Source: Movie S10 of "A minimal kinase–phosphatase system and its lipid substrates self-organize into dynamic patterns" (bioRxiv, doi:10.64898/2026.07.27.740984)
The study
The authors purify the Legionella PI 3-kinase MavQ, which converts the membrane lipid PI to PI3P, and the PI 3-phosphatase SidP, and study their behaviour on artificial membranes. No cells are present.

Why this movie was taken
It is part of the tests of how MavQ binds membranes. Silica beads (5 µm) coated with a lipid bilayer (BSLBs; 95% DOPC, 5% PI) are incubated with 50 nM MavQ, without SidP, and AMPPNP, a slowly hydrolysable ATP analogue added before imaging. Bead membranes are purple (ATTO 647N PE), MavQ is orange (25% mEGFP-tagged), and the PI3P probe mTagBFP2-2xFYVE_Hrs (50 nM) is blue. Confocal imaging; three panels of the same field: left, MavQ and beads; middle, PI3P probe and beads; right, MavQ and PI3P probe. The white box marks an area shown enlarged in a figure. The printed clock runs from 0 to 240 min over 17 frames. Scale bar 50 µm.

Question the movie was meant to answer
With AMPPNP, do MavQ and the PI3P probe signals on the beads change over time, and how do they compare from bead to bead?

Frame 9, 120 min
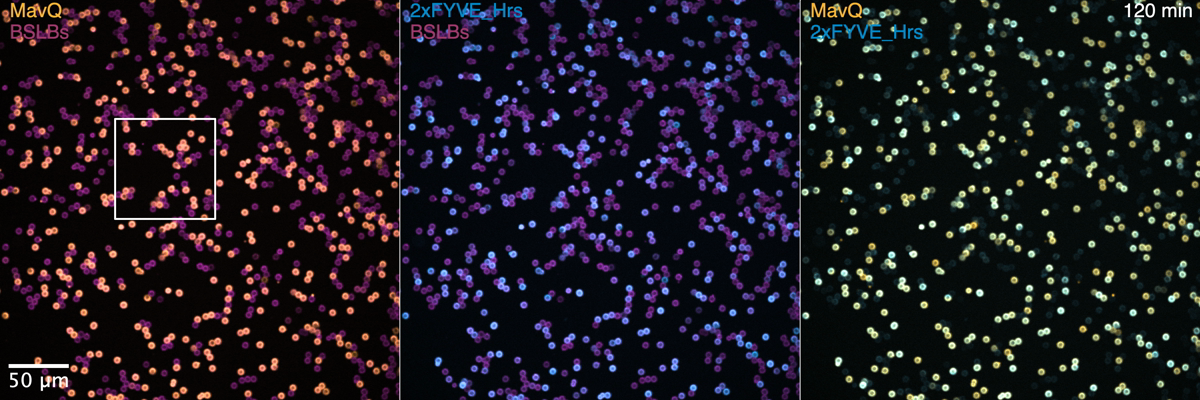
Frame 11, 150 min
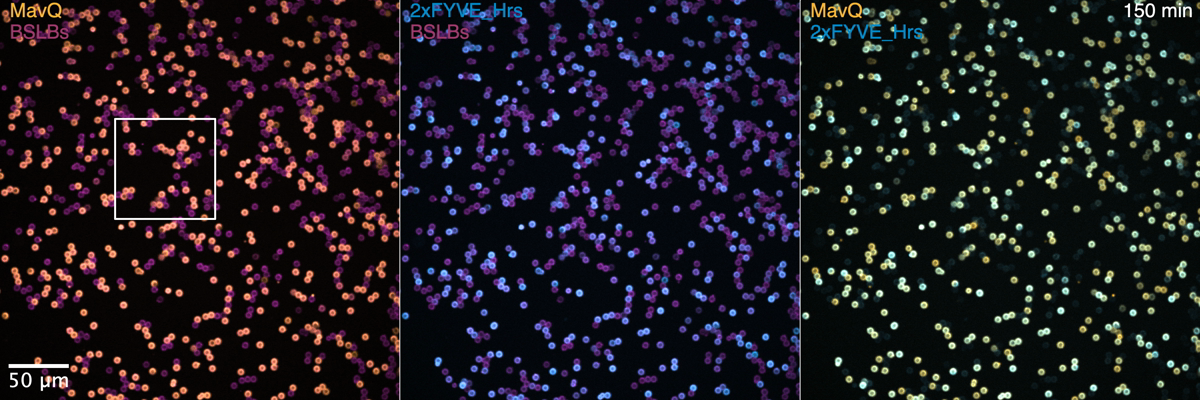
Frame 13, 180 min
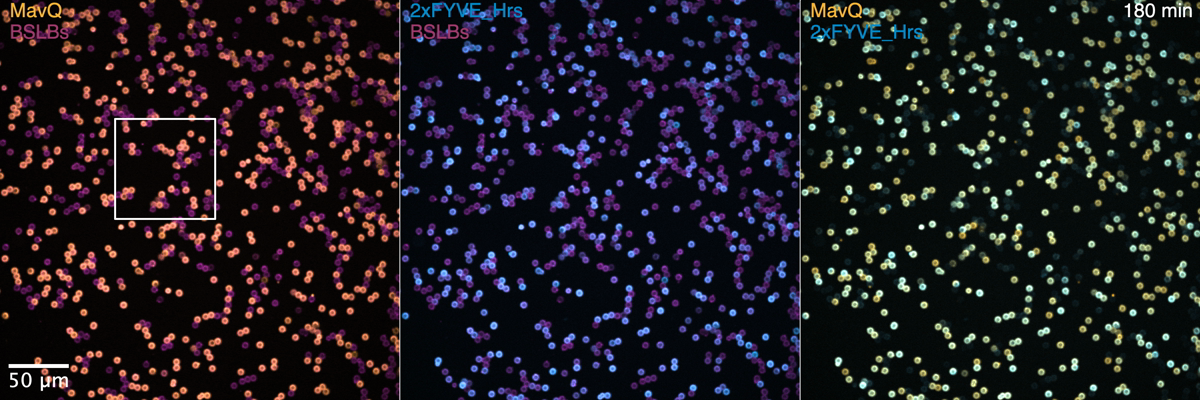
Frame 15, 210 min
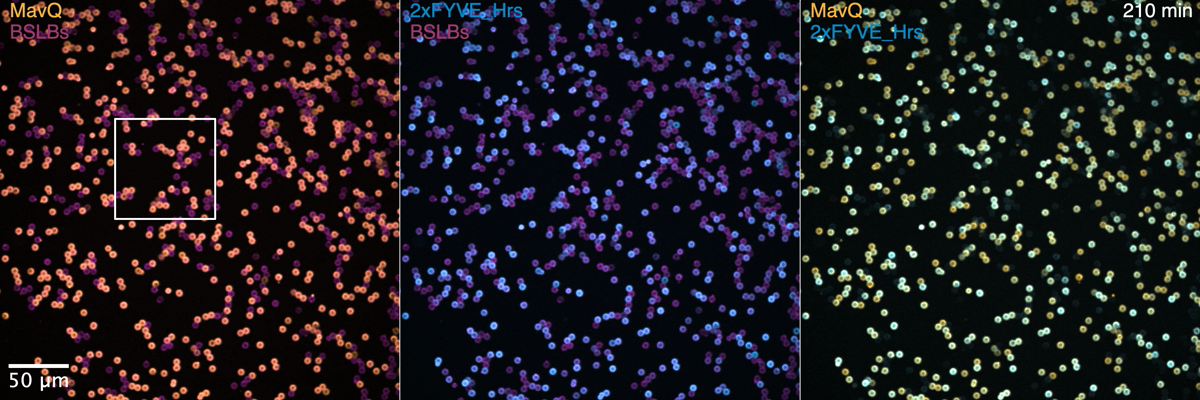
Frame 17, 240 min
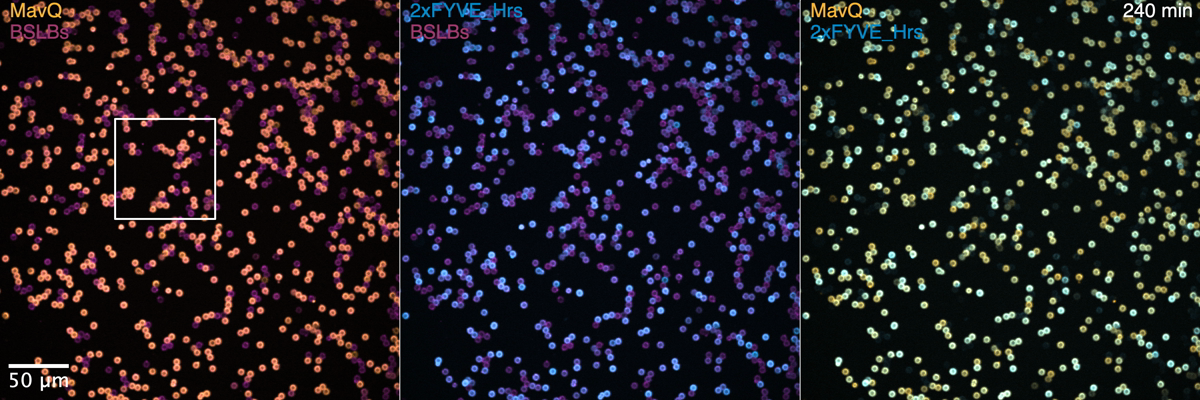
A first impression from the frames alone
Late MavQ coats load fast with little matching rise in the PI3P probe. Frames: coats appearing from 105 min on are MavQ-dominated and most remain so for an hour or more, yet each fills as a whole ring within about 15 to 30 min. Inference: the growth phase may not need a comparable amount of FYVE-accessible PI3P, which would favour MavQ-MavQ contacts or PI3P held by MavQ itself. Masking of PI3P by dense MavQ and shortage of probe remain alternatives.

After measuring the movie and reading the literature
Late MavQ coats carry far less PI3P probe
In this one film, beads that gain their MavQ coat after two hours fill almost as fully and as fast as early ones but gain only about a third as much PI3P probe; whether they truly hold less PI3P or the probe simply fails to report it was not tested.

Under the slow ATP analogue AMPPNP, beads switch one by one from bare to MavQ-coated. The question is whether late coats form without a matching rise in the PI3P probe.

The tests that would give the cause, fresh probe added late, lipid chemistry or MavQ mutants, cannot be run on a film, and no second AMPPNP bead movie exists. What follows is one field.

The mismatch is real. I read the probe from the panel without MavQ, since MavQ's display colour leaks into blue. Beads switching at 30-45 min gained 142 units of MavQ and 62 of probe; those switching at 120-210 min gained 121 and 20. Of 119 beads switching from 105 min on, 118 fall below the early median probe/MavQ ratio, while 117 have a MavQ gain in the early range. With MavQ matched, 82 of 84 late beads have less probe. Late coats fill as fast as early ones at this sampling, and only 2 of 66 catch up.

Three parts of the first reading need narrowing. The late rise is small, not absent: 85 of 88 rise clearly after an approximate correction for bleed-through. There is no threshold at 105 min; the ratio declines from the start. Crowding plays no measurable part.

The cause is open. Uptake slows with clock time on beads of all ages, so something shared is changing. One candidate is free probe running out. A full-film extrapolation looked like a finite pool, but it failed when fitted on the first two hours alone. Moreover, early beads keep their probe (106 of 109 still rise), unswitched beads keep their baseline (6 of 38 fall), and the solution background is flat. A declining capacity to make PI3P fits these facts slightly better, and would mean that late coats really contain less. Against it, beads go on switching at a steady 10-20% per 15 min, and nothing here shows that production stops. I put these two at about 38% and 32%, too close to choose. Masking by dense MavQ is unlikely alone, because 109 of 109 early beads gain more probe after their coat is full; yet in the ATP movie probe falls while MavQ rises, so competition may contribute.

The paper reports all-or-none binding and argues from separate experiments that MavQ's C-terminal domain gives cooperativity. It plots MavQ only; Fig. 2D shows unequal probe without comment. Related kinase feedback and probe competition are known. What is new is the bead-by-bead decline. That coats need little PI3P remains a possibility, at about one in three.

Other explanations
1) Free active probe runs down and is released slowly (about 32%). For: shared clock factor; full-film rates at three ages extrapolate to zero near one total of bound probe (24,349, 24,138, 23,750). Against: that agreement is partly circular and FAILS when fitted on clock 120 min or earlier only (26,285, 22,717, 48,821). Background is flat (12.2, peak 13.6, end 12.0; its roughly 13% fall after the peak is shared with S8 and S9, and detector offset is unknown). Unswitched baseline and early beads do not fall. Rough estimate from a check: 18-37 nM PI against 50 nM probe, so whole-well exhaustion is not expected nominally; inactive probe or slow diffusion would be needed.
2) Masking or competition by dense MavQ (about 15%). For: in S8 (ATP) probe falls from 101 to 55 while MavQ rises from 83 to 165, then falls to 122, background nearly steady. Against as sole cause: 109 of 109 early beads gain further probe after their coat is full, and at matched MavQ 82 of 84 late beads have less probe.
3) Late beads intrinsically poorer in usable PI (about 12%). For: age x cohort fits nearly as well; pre-switch probe correlates with final probe (rho 0.49). Against: starting membrane signal does not predict switch time (rho -0.07); probe one frame before the switch is not lower in late beads (median 19.4 versus 15.2).
4) Crosstalk, bleaching, focus (about 3%): against, checks.
MavQ-MavQ contacts may act in any of these; this film does not measure them.

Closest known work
Nearest: PMC13483921 (source preprint, passages opened by DOI). Same: movie, all-or-none switching, CTD-based cooperativity. Left as new: the per-bead fall of probe gain with switch time at near-constant MavQ gain.
PMC9470164 (passages opened): PIP5K binds its product cooperatively and dimerises with density; notes slowing by substrate depletion. Same kind of feedback; late, probe-poor coats not seen in the passages read.
PMC8617498 (passages opened): stochastic lipid-enzyme kinetics on beads and corrals, with under 0.1% of lipid bound by probe. Differs: here probe and PI are comparable by my estimate, so read-out is easier to distort.
PMC11812570 (passages opened): overexpressed PIP3 biosensors outcompete AKT1 in cells. Same principle of probe/effector competition; opposite direction, other lipid.
PMC11405805 (not opened; abstract): product recognition in PIP5K feedback.

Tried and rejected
- Right-panel blue as the probe measure: leaks MavQ colour.
- Finite-pool extrapolation as proof of probe exhaustion: agreed on the full film but not when fitted on the first 120 min, so withdrawn as strong support.
- Sharp change at 105 min: decline is continuous.
- Crowding or early neighbours: no correlation (rho 0.15, p 0.16 for early neighbours).
- Bead age alone: 45% of rate variance against 67% for clock.
- Starting membrane amount.
- Absolute levels between movies: display scaling appears set per movie.

